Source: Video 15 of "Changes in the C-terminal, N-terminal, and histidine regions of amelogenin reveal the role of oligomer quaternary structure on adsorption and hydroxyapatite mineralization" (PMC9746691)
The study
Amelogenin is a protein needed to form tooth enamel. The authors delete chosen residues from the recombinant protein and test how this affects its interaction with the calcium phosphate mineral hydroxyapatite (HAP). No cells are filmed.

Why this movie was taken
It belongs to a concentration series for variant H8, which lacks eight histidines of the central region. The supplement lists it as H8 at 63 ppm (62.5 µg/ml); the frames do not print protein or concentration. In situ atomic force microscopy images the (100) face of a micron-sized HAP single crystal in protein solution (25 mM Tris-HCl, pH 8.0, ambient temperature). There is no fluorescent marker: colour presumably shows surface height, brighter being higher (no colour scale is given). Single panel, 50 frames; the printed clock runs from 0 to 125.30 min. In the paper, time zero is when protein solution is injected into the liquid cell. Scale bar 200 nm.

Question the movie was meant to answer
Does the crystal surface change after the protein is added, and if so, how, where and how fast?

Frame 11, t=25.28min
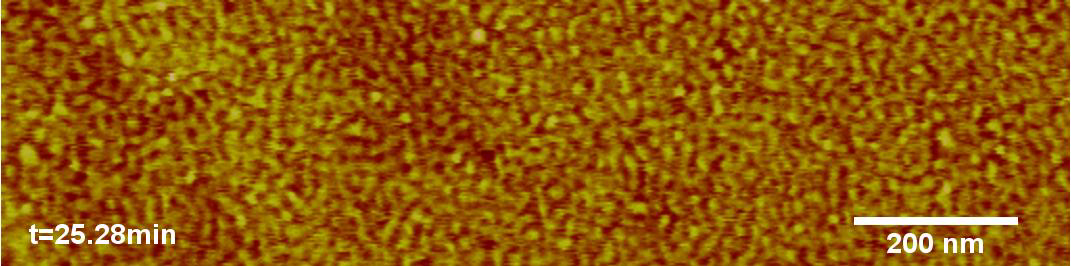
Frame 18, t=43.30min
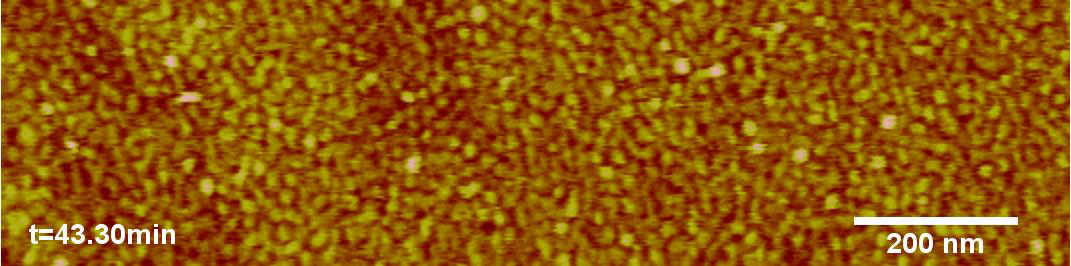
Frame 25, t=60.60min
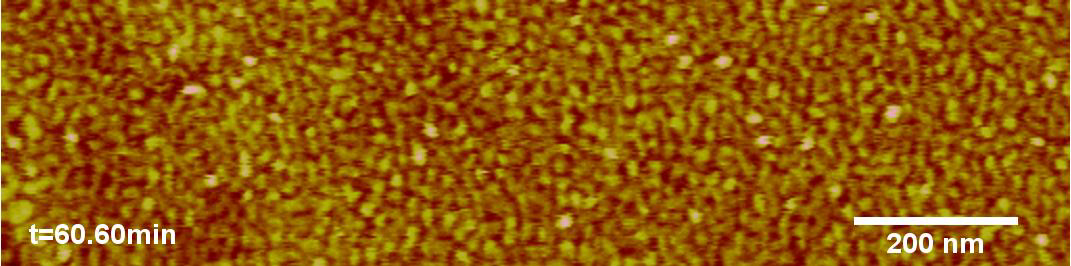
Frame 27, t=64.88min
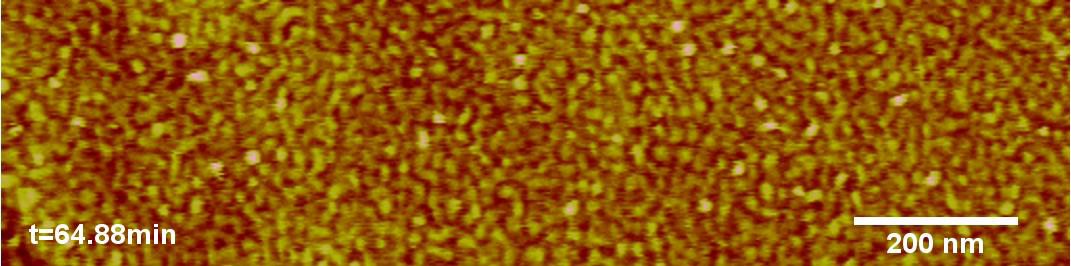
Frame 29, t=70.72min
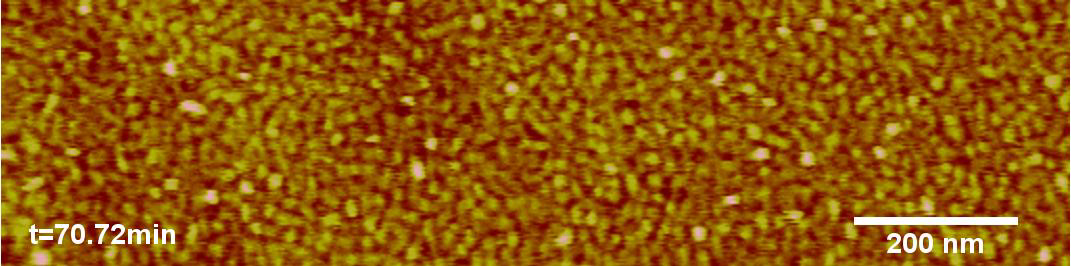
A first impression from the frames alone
A second, slow stage: sparse tall assemblies build up on a finished layer without spreading, clustering or moving. Seen: after the layer looks full at about 8 min, isolated taller assemblies about 15-20 nm wide go from about 5 at 25 min to about 46 at 125 min. They keep their neighbours through drift, stay about the same width, and neither merge into patches nor clearly seed new ones beside them. The background describes no such stage. Established: nucleated multilayer growth would normally widen islands or add near existing ones. Inference: H8 may stack on bound H8 as single, self-limited units at rare receptive sites, so that loss of the histidines exposes occasional protein-protein contacts without allowing a full second layer. The alternative is that bound assemblies slowly swell or stand up.

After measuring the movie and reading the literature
Sparse second protein layer slowly forms on crystal
After a tooth-enamel protein variant has covered the mineral, isolated taller spots slowly build up at mostly fixed places on top; this is most likely the second protein layer that the authors already describe and quantify, although how each spot forms is not settled by the movie.

Three tests the mechanism needs cannot be run on this file: exchange for protein-free buffer, calibrated heights, and a change of tip or force. One that can be run, how each site rises, came out mixed. What follows separates the seen from the inferred.

Seen. After H8 covers the crystal face, tall spots build up slowly: none at 8 min, 2 at 25, 30 at 61 and 59 at 125 min; a stricter threshold ends at 46, the first reader's number. A count scaled to each frame's own layer also rises, 0 to 38, so this is not display scaling. Of 55 well-tracked spots, 7 end before frame 46. Median net displacement is 5.9 nm, though 7 of 32 exceed 10 nm. The claim of constant width fails: 22 of 32 long-lived spots enlarge.

Other movies. The same detector finds 4 rising to 158 spots with H8 at 125 ppm, 0 at every sampled time at 31 ppm, and a few that do not persist as a rising population at 8 and 15.6 ppm. Full-length rpM179 at 125 ppm gives 1-8 with no steady rise. Each condition is one movie, so this is a consistent ordering, not a replicated dose curve.

Inferred. Dose dependence fits protein arriving from solution as a second layer. Rise times temper that: 20 of 47 sites rise within 4 frames, 14 take 5-12 frames and 13 longer. My earlier step score could not tell these apart. Slow sites may add protein piecemeal or swell; the movie cannot say. 'Single, self-limited units at rare receptive sites' is not supported, because spots enlarge, the count is still climbing at the end, and at higher dose spots run together. Isolation needs nothing beyond low coverage.

Source paper. It describes a monolayer followed by a second layer of oligomers at 125 ug/ml, with H8 adsorbates aggregating into larger ones, and cites this movie in its concentration series. It plots H8 coverage, heights and a Hill plot whose lowest H8 point, by spacing, is this concentration at about 11% coverage (inference).

What remains is small: at 63 ppm, newcomers ignore existing spots (7% v 8% within 25 nm, 41 newcomers), and no plateau is reached. This touches the paper's lateral-cooperativity reading, n = 2.11, but the test has only about half the power needed to see a two-fold effect. The build-up is real and its main explanation is already in print.

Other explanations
1. Bound assemblies swell or stand up in place, as the main cause: about 12%. For: 13 of 47 sites rise over more than 12 frames and 14 over 5-12; sites are already slightly tall beforehand, about 350 v 315 at random sites; spots enlarge. Against: 20 of 47 rise abruptly, and the dose dependence among H8 movies, though dose could also alter the first layer. Buffer exchange would decide.
2. Tip, force or display change: about 1%. For: contrast SD rises about 10%, and blob-height MAD rises 32 to 45. Against: persistent fixed sites, steady median, scale-free count also rises.
3. Debris or larger nanospheres settling: about 2%. Against: few at lower H8 doses; H8 nanospheres in solution average 47 nm, larger than these spots. Height was not calibrated.
4. Mineral growth: under 1%. The described solution is Tris buffer and protein only.

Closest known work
PMC9746691 (source, opened) is the nearest: same movie, same second-layer process, coverage at this concentration in the Hill plot. Left over: spot-by-spot counts, rise times and random placement at 63 ppm. PMC4109566 (opened in passages): bulk proteolysis of amelogenin adsorbed on HAP; its discussion cites protein layers on apatite thinner than solution nanospheres; no second-layer imaging in the passages read. PMC3184955 (abstract only, not opened): nanosphere structure. Tao et al. 2015 and 2019, cited in the source for the same AFM method: not found by search, not read. Chen et al. 2012, PMC3427831, in situ AFM of amelogenin on mica: tried, not in the open collection.

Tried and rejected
The step-versus-ramp test as proof of landing: withdrawn after simulation showed slow ramps pass it; replaced by free-duration fits, which came out mixed, 20/14/13 of 47. Constant spot width: rejected (22 of 32 grow). Display rescaling as the cause: rejected. Clustering or seeding beside existing spots: no excess seen, but a two-fold effect is not excluded. Discrete second height peak: not seen. The first run of the step test crashed on an edge track.

